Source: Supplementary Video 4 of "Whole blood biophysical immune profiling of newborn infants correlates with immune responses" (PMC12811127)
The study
The authors built a compact microfluidic system (BLIPI) for a neonatal intensive care unit. A drop of whole blood from term infants (cord blood) or preterm infants (arterial blood) flows through a pillar array that deflects cells sideways according to size and deformability. Faster flow compresses cells and so probes deformability.

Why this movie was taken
It illustrates real-time detection of white blood cells (WBC) in the chip's detection region. Top: greyscale microscope view; software marks each detected WBC with a pink dot. Bottom: histogram of apparent cell diameter at a given flow rate; the axis runs to about 12 (µm according to the text, 200 nm bins) and the vertical axis is percentage of cells. N is the printed cell count. The printed clock runs from 0m0s to 1m0s. There is no scale bar in the frames. The donor, the flow rate and how this movie differs from Video 3 are not stated.

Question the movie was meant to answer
Where across the detection region are WBC detected, and what apparent-size distribution do they give over the recording?

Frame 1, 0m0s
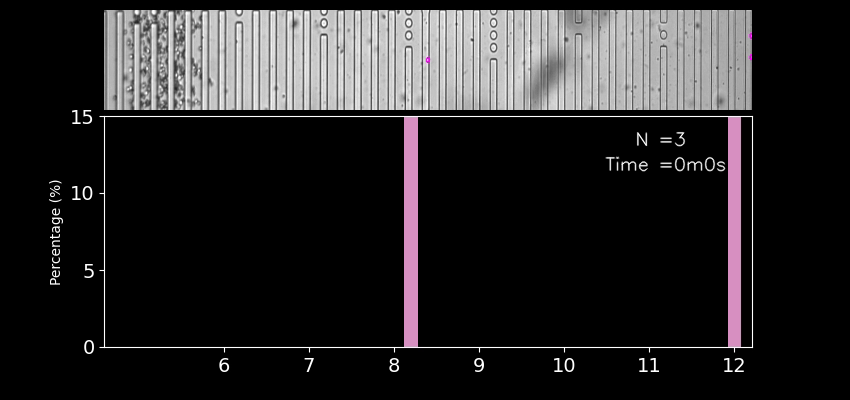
Blood cells are being sorted by how they bump through a pillar array, and this detection region reads out where each cell ends up. In this kind of sorting, cells below a critical size weave between the pillars with the flow, whereas larger or stiffer cells are pushed sideways at each pillar. A leukocyte's exit position therefore gives an apparent diameter that combines true size with how far flow squeezes it. That squeezing depends on its cortical actin, membrane reserve and nucleus, which activation can remodel; in neutrophils, for example, priming stiffens the cell (PMC5470826).

At the start, the two main blood populations already look separated. Densely packed small cells fill the lanes at the low-diameter end, below about 6. These are probably red cells: discs about 7–8 µm across, but thin enough that, aligned with the flow, they sort as much smaller particles (PMC4213443). The wider lanes are nearly empty, as expected if leukocytes are rare and deflected away from the red-cell stream.

The software has marked three WBC, one near 8 and two at the far edge near 12. With N=3, the two bars run off the 15% scale and do not yet describe a population. All three marks lie where a companion recording also opens with marks: the one near 8 on a lane wall at the identical spot, the edge pair within a few per cent of the lane's length. They are therefore probably fixed features called as cells, not large or stiff leukocytes. The coming minute will test whether consistent size groups emerge.

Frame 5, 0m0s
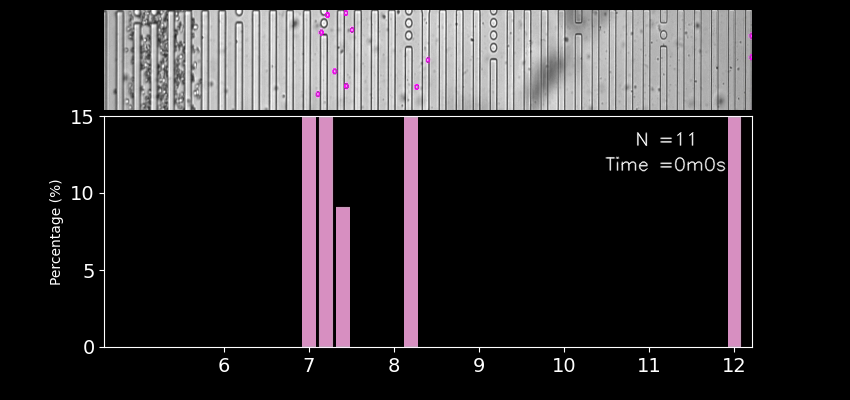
Leukocytes are now arriving mainly in the lanes just beyond the red-cell stream. Of eight new detections, seven fall between about 7 and 7.5 and one lies near 8.2, beside the doubtful first call there, while the small cells, probably red cells, stay packed below 6. These leukocytes were displaced enough to leave that stream but less than the cell near 8, so they are either intrinsically small, as many lymphocytes are, or larger cells such as neutrophils that flow has compressed. Position alone cannot separate these, and nucleated red cells, common in newborn blood, could also be counted here.

Seven cells are added in one step while the clock still reads 0 s. Their marks spread over four lanes, so most must be different cells; two lie in one lane about 70% of its visible length apart and could be one cell caught twice as it passed. The 7.4 bar falls to 9% only because one cell is now shared among 11. The marks evidently accumulate rather than follow moving cells. No further cells join the two at 12, leaving that edge group doubtful.

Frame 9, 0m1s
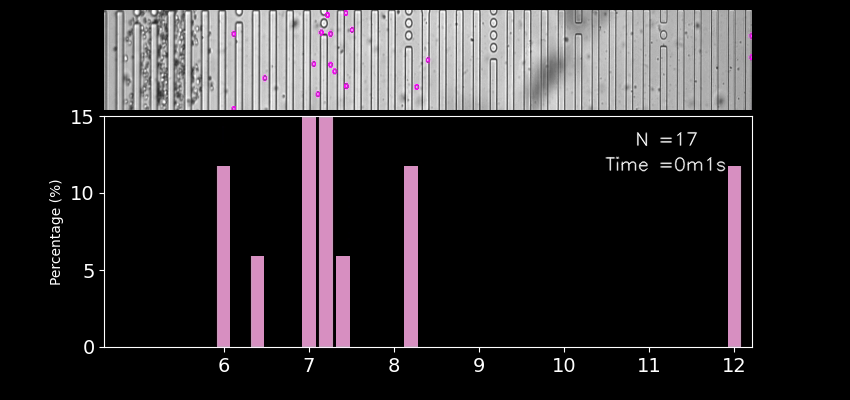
Leukocytes keep arriving mostly at modest displacement, and the distribution now has a tail reaching down to the red-cell boundary. Three of six new detections join the group between 7 and 7.5, which now holds 10 of 17 cells. Two others fall near 6 and one near 6.4, just outside the packed small-cell lanes. These were barely deflected, so they are probably small lymphocytes or very compliant leukocytes that the flow squeezed. The two near 6, however, are added in the same step and lie in one lane, about 70% of its visible length apart, as one cell counted twice during its passage would. So close to the dense stream, a nucleated red cell or a red-cell doublet could also be called a WBC.

The group near 8.2 and the edge pair at 12 gain no cells. Their bars fall to about 12% each only because two cells are now shared among 17, so no cell has softened or changed size. The count rises by three, holds, then rises by three again, which fits patchy arrival of rare cells with some double counting. The lead of the 7–7.5 group is encouraging but still rests on few cells.

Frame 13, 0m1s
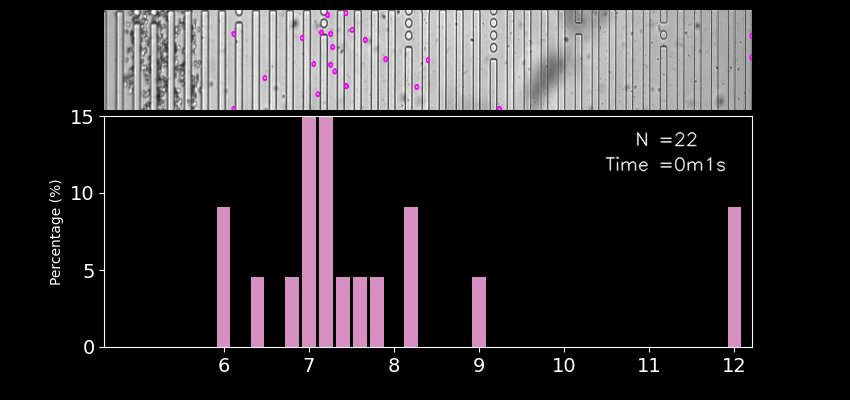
The leukocytes now form a broader, more continuous spread around the 7–7.2 core rather than a few isolated sizes. Of five new detections, one joins that core and the others land near 6.8, 7.6, 7.8 and 9, so 14 of 22 cells now lie between about 6.8 and 7.8. The gap toward 8.2 is closing, which weakens the idea that the cells there are a distinct group. A spread like this is expected from mixed leukocytes, because lymphocytes, neutrophils and monocytes overlap in size and each cell yields differently to the flow.

The cell near 9 was deflected furthest of the new arrivals. It could be a monocyte, a stiffer granulocyte or a doublet, and one event cannot decide.

Cells are added one or two at a time, which favours individual counting of sparse cells over large batches here. The barely deflected and edge groups gain nothing, so their falling percentages reflect only the larger total.

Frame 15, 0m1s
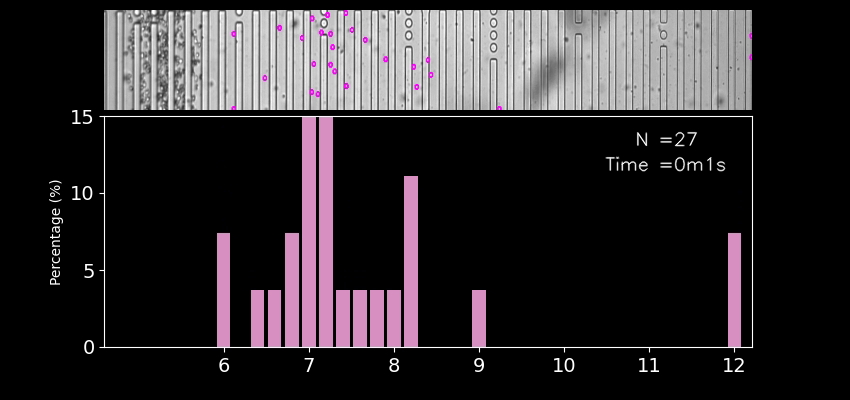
Leukocytes are now filling in both shoulders of the distribution, so detections run without a gap from about 6.4 to 8.2. Two new cells land first on the high side, near 8.0 and 8.2. Three then follow on the low side, near 6.6, 6.8 and in the 7–7.2 core, which holds 11 of 27 cells. Cells of different displacement arriving so close together fit a mixed blood sample being sorted, rather than leukocytes progressively stiffening or softening.

The 8.2 group gains its first cell since early in the movie and now has three, against one in each bin from 7.4 to 8.0. My earlier note leaned too far toward a single spread: a second, more strongly deflected group is still possible. It could be larger or less compliant cells, perhaps granulocytes or monocytes beside a lymphocyte-rich core, but three cells could also cluster by chance.

The edge pair and the cells near 6 and 9 gain nothing, and the small-cell stream stays below 6.

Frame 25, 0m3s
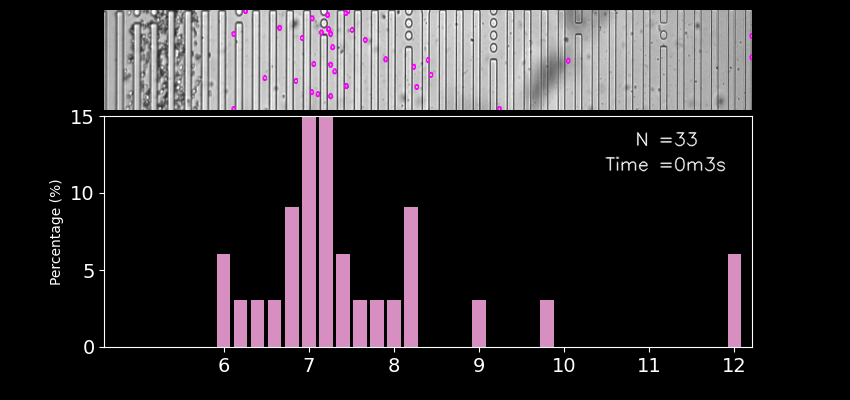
Leukocytes continue to exit mostly at modest displacement, and the distribution now runs unbroken from the red-cell boundary near 6 up to 8.2. Of six new detections, two join the 7–7.2 core and one lands on each side, near 6.8 and 7.4. A 6.2 cell fills the last gap in the low tail. The core holds 13 of 33 cells, about the same share as before, so the balance of deflection is steady and nothing suggests leukocytes stiffening or softening.

The 8.2 group stays at three cells, so a distinct second population gains no support here. One cell near 9.8 was deflected further than all but the edge pair. It could be a large monocyte, a stiff granulocyte or a clump, but it was called beside an out-of-focus shadow, so a false detection is possible.

Arrivals have slowed, with a pause and then pairs of cells. Sparse, uneven delivery probably explains this, though the early burst may have inflated the starting rate.

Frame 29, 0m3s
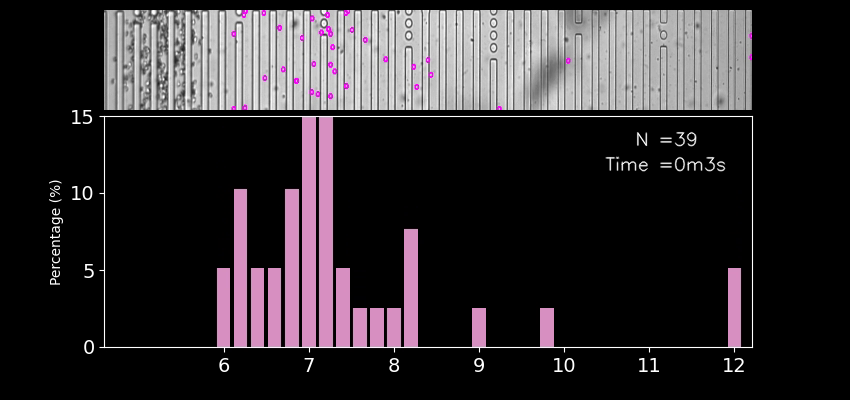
Leukocyte detections have shifted toward the least-deflected side: all six new calls fall between about 6.2 and 6.8. One each joins the bins near 6.4, 6.6 and 6.8; after a pause, three more land together near 6.2. Cells near 6.0–6.6 now make up 10 of 39, against 5 of 33 before, while the 7–7.2 core stays at 13. My earlier view that the balance was steady was premature, though six cells are too few to show a lasting change.

Small lymphocytes or very compliant leukocytes could exit here. The 6.2 trio is less secure, because its visible new marks lie at opposite ends of one lane beside the dense stream of probable red cells. They may be several cells travelling together, one cell counted repeatedly as it crossed, or nucleated red cells or doublets.

No strongly deflected cell arrives, so the 8.2 group and the edge pair remain unsupported.

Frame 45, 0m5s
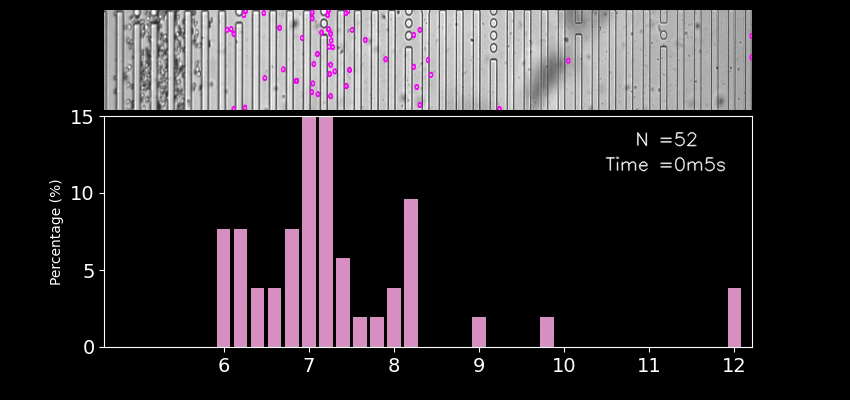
Leukocytes are again exiting mainly at modest displacement, while a smaller, more deflected group grows. Of 13 new detections, seven join the 7–7.2 core, which rises to 20 of 52 cells, and one lands near 7.4. The surge of barely deflected cells did not last, so it was probably uneven arrival rather than leukocytes softening.

Two detections near 8.2 and one near 8.0 arrive at separate times, giving seven cells there against only two between 7.6 and 7.8. My view that the 8.2 group was unsupported now looks too dismissive. A lymphocyte-rich core beside larger or stiffer granulocytes or monocytes is one possible explanation, but numbers are still small and position cannot identify cell type.

The two new calls near 6.0 sit beside an older mark at the edge of the probable red-cell stream, so a doublet, nucleated red cell or repeat call remains plausible. No cells join those at 9 or beyond.

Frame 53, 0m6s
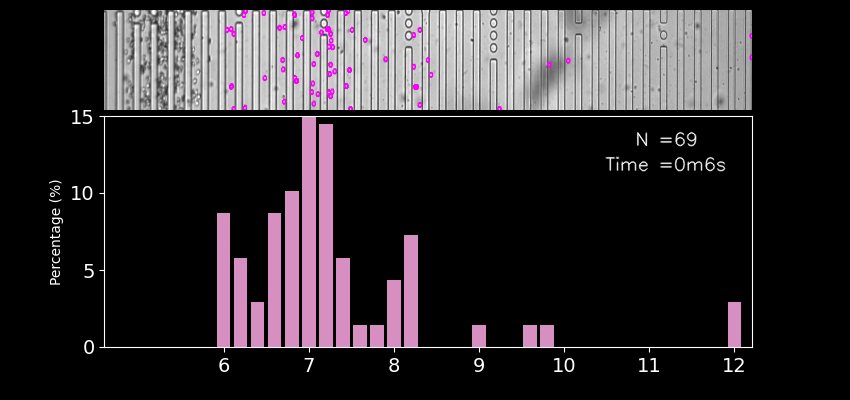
Leukocytes are still leaving the array mainly at modest displacement, but the low shoulder is filling and the main group is becoming broader. Of 17 new detections, seven land near 6.6–6.8 and five in the 7–7.2 core, which holds 25 of 69 cells, about the same share as before. A continuous rise from 6.6 into the core is expected if lymphocytes of varied size mix with more compliant leukocytes. The cells come in uneven bursts, so this shift probably reflects which cells happened to arrive, not softening.

The dip at 7.6–7.8 persists, with two cells against eight at 8.0–8.2, so a second, larger or stiffer group remains possible. Its only new cell, near 8.0, falls almost on a mark made about five seconds earlier; cells cross the whole region between frames, so this is a new arrival following the same path rather than the older cell counted again. The two near 6.0 are added in the same step with nearly overlapping marks, as a doublet or double-counted cell would be. The new 9.6 call lies on the out-of-focus shadow, so a false detection is possible, though in a companion recording lanes crossing the same shadow show no excess of calls there.

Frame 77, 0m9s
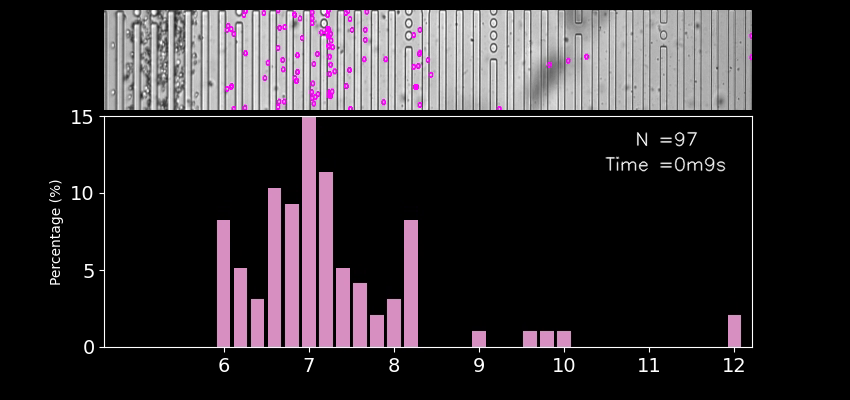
Leukocytes are still sorting mainly into the moderately deflected core, whose share has stayed stable as the count grows: nine of 28 new detections join 7–7.2, giving 34 of 97 cells (35%, against 36% before). Eight fall at 7.0 and four at 6.6, where mixed small lymphocytes and compressed granulocytes could both exit. A steady share amid uneven arrivals favours sampling of one mixed population over leukocytes changing stiffness.

The more deflected 8.2 lane rises from five to eight cells, but the valley before it also fills: 7.6–7.8 goes from two to six, so the persistent dip I described is now shallower. Three of those arrive close together in one lane, so a single cell may have been counted repeatedly. The 8.2 additions likewise lie close to one another. A second group of larger or stiffer leukocytes therefore remains plausible, not established.

A late detection near 10 lies clear of the shadow, making a large monocyte, stiff granulocyte or clump more credible there.

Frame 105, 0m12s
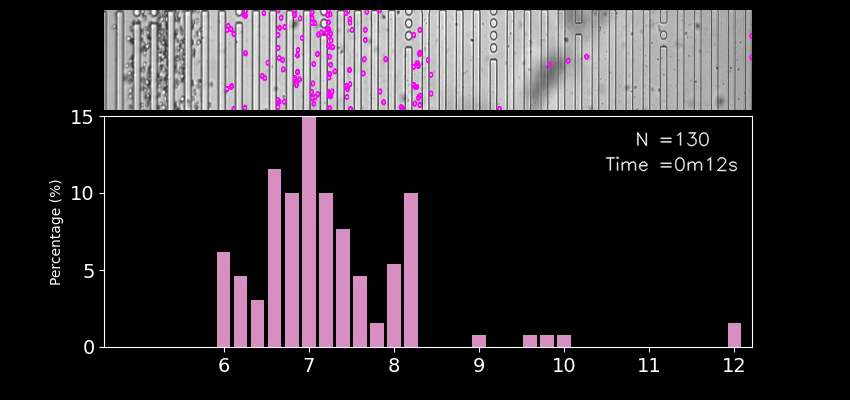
Leukocytes are now separating more clearly into a broad, moderately deflected group and a smaller, more deflected one. Of 33 new detections, nine fall at 8.0–8.2, giving 20 of 130 cells there (15%, against 11% before), while the valley at 7.8 stays at two. Three 8.2 cells arrive early and the rest come one or two at a time, so one passing cell is unlikely to explain the whole gain, although some new marks nearly overlap. Larger or less compliant granulocytes or monocytes beside smaller lymphocytes could produce this split. Yet no cell falls between 8.2 and 9, a sharper cutoff than I would expect from cells alone, so lane geometry or binning may be pooling them.

The main group also broadens: 6.6–6.8 gains nine cells and 7.4 five, but 7–7.2 only six. Its share drops to 31%, so I overstated its steadiness, though uneven sampling remains likelier than softening. The 6.0 bin gains none, so the red-cell boundary is not continuously generating false calls.

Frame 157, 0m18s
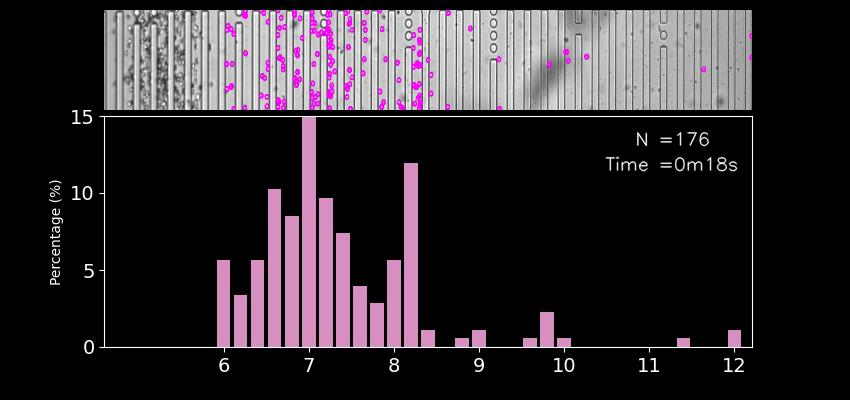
Leukocytes are now reaching the more strongly deflected lanes in greater numbers, so the two-part distribution is firmer. Eleven of 46 new detections fall at 8.0–8.2, giving 31 of 176 cells (18%, against 15%), while 7–7.2 gains only seven and drops to about 27%. The 8.2 cells arrive over several seconds, mostly singly and with four in the last, so repeat calls alone are unlikely to explain the growth. Their marks nearly all follow one narrow line within one lane, so cells of somewhat different size may be sharing a single exit path. Larger or less compliant granulocytes or monocytes remain possible; the valley at 7.8 gains three cells, so the groups overlap.

I overstated the sharp cutoff above 8.2: two detections now fall at 8.4 and one at 8.8. The 8.4 pair appears in a single step at opposite ends of one lane, however, as one crossing cell would.

Three calls at 9.8 arrive together with only one obvious new mark beside the shadow, suggesting one object counted repeatedly. The low shoulder gains six cells at 6.4, but four are added in the same instant, so they are probably one or two cells counted repeatedly or a clump; this is no sign of leukocytes stiffening.

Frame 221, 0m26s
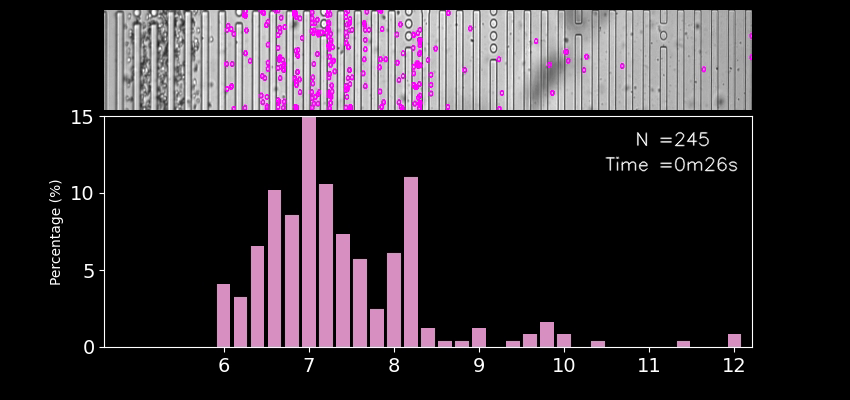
Leukocytes are still sorting into the same two overlapping groups, and new arrivals now mostly reinforce that pattern. Of 69 new detections, 17 join 7–7.2 and 11 join 8.0–8.2, giving 26% and 17% of 245 cells, almost unchanged. Leukocytes showing a lasting change in stiffness should drift toward one side, and they do not. The 8.2 lane gains at most one cell for several seconds, then four in about two, so patchy delivery explains its swings.

The valley narrows: 7.6 gains seven cells but 7.8 only one. A continuous mix of lymphocytes and compressed granulocytes could fill the main group's upper shoulder. The columns of rounded posts do not explain the peaks, because they recur at every unit of the scale, including near 6.2 where few cells exit. The lesser peak is nevertheless confined almost to one physical lane, with far fewer marks in the lanes on either side, so the way a single lane collects cells may still sharpen it.

Seven more strongly deflected cells scatter from 8.4 to 10.4, all singly, making rare large or stiff leukocytes more credible, though one call lies beside the shadow. The 6.0 bin again gains none, arguing against steady red-cell spillover.

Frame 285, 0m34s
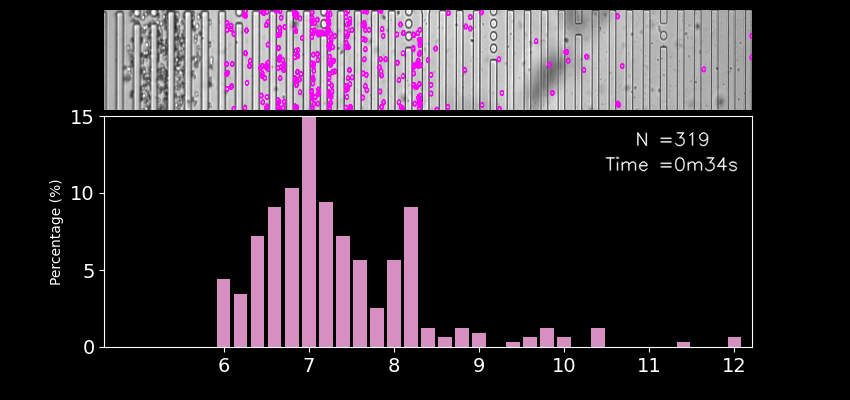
Leukocytes are now filling in the moderately deflected group, which has become a smooth hump centred on 7.0, while few reach the lanes at 8.0–8.2. Of 74 new detections, about 20 join 7–7.2, holding its share at 26%, and 12 join 6.8, removing the dip beside the core. This rounding is expected as sampling improves for overlapping lymphocytes and flow-compressed larger leukocytes, although repeat calls are also frequent here: about 17 of the new detections share a step and a size bin with another.

The 8.0–8.2 bins gain only five cells, so their share falls from 17% to 15%. I was too quick to say arrivals were reinforcing both groups; patchy delivery or earlier repeat calls may have inflated the second. The valley at 7.8 nevertheless remains near 2.5%. Softening is unlikely, since the core itself does not move.

Three calls at 10.4 appear in a single step, at opposite ends of one lane, so they are probably one large cell or clump counted repeatedly. The 6.0 bin gains four after a long pause, mostly late, so occasional red-cell doublets or nucleated red cells remain possible there.

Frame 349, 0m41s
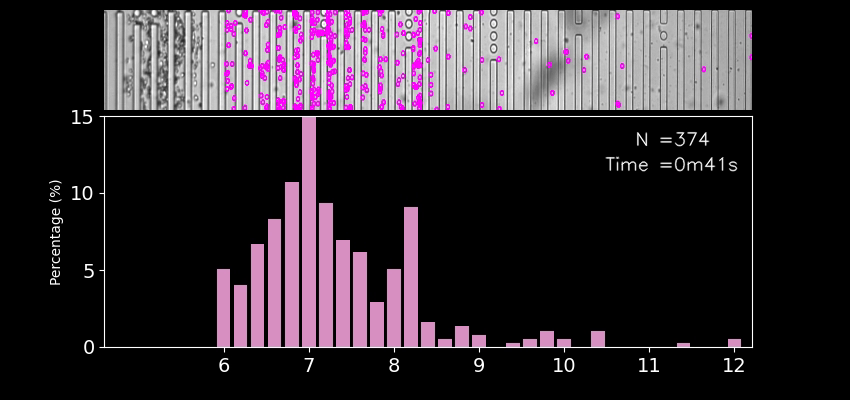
Leukocytes are now being sorted into almost the same distribution as before, as expected when one mixed population is sampled without a lasting change in cell stiffness. Of 55 new detections, about 15 join 7–7.2, which holds about 26% of 374 cells for a third interval, and seven join 6.8.

The 8.2 lane gains about five cells and keeps its 9% share, so I made too much of its last slow spell. Larger or less compliant granulocytes or monocytes could sustain this lesser peak, but the valley at 7.8 is filling slightly, so the groups overlap and lane geometry still could sharpen them.

The least-deflected cells appear to surge, with 6.0–6.2 gaining nine, but this is probably fewer cells than it looks. Three at 6.2 are added in one step, and about four seconds later 6.0 gains four as two pairs, each pair in one lane and about 70% of its visible length apart, which fits single cells counted twice in passing. They could be small lymphocytes or nucleated red cells beside the probable red-cell stream. Nothing new appears beyond 8.8, so very large or stiff leukocytes remain rare.

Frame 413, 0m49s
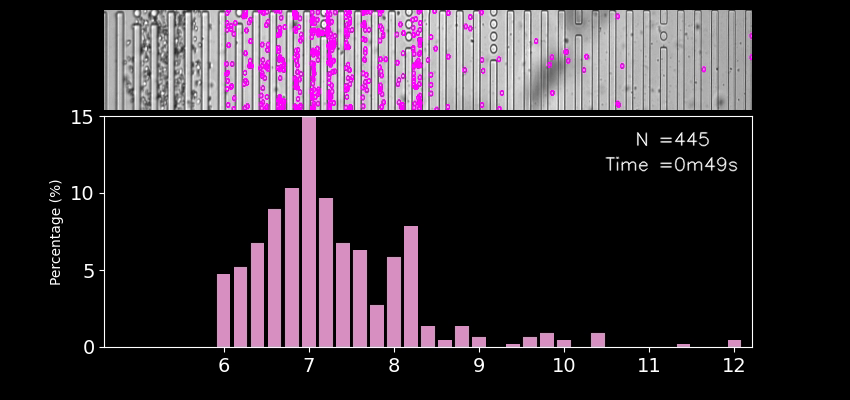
Leukocytes are still exiting mainly at modest displacement, and the distribution keeps its shape. About 21 of 71 new detections join 7–7.2, keeping its share near 27%, and nine join the shoulder at 6.6, so nothing suggests that the leukocytes as a whole are stiffening or softening.

The 8.2 bin gains only about one cell and falls from 9% to 8%, while 8.0 gains about seven, six of them in the first few seconds. This need not mean smaller or softer cells: nearly all the new 8.0 marks lie on the near side of the same physical lane whose far side supplies most of the 8.2 calls, so the bin edge is splitting one exit lane. The two bins together still hold about 14%, and 7.8 gains only one, so a group of larger or less compliant granulocytes or monocytes remains plausible, though its sharp peak may partly reflect lane geometry or repeat calls.

Near the probable red-cell stream, 6.2 gains eight, but six of these come as pairs in a single step, so perhaps five objects, small lymphocytes or nucleated red cells, were counted. Detections slow through the interval, probably from patchy delivery, and the only gain beyond 9 is a doubtful call on the shadow.

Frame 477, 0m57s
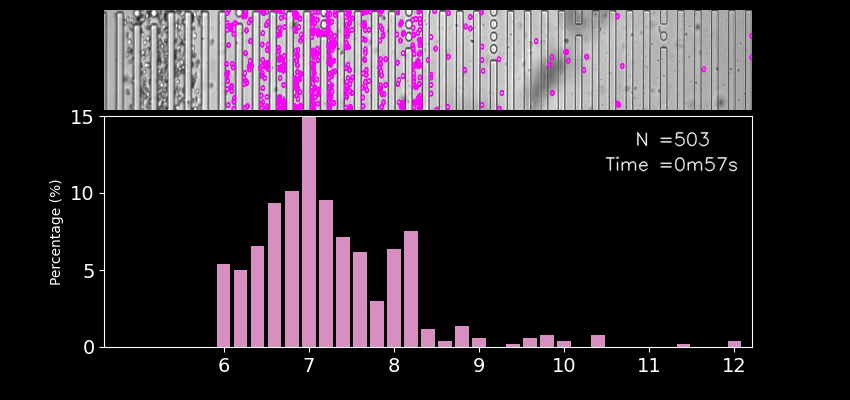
Leukocytes are still being sorted into the same two overlapping groups. Of 58 new detections, 13 join 7–7.2 (26% of 503 cells) and nine join 8.0–8.2 (14%, unchanged), while 7.8 stays near 3%. A mixed population with steady deformability over the minute explains this best. The lesser peak may hold larger or less compliant granulocytes or monocytes, but its cell type remains unknown. Three of its cells arrive at 8.0 within the first second, two of them in one step, so repeat calls remain possible.

Detections start slowly, then roughly triple in rate, supporting patchy delivery as the cause of the earlier slowdown.

The least-deflected bin, 6.0, gains six, four in the last two seconds, and now exceeds 6.2, yet nothing is counted below it. Such an abrupt edge suggests a detection limit, and a companion recording with a very different distribution stops at the same value, so the edge belongs to the counting rather than to these cells. Small lymphocytes or very compliant leukocytes hidden among the probable red cells may go uncounted. I focused too much on false calls there and too little on missed leukocytes. Beyond 9, no cell is added.

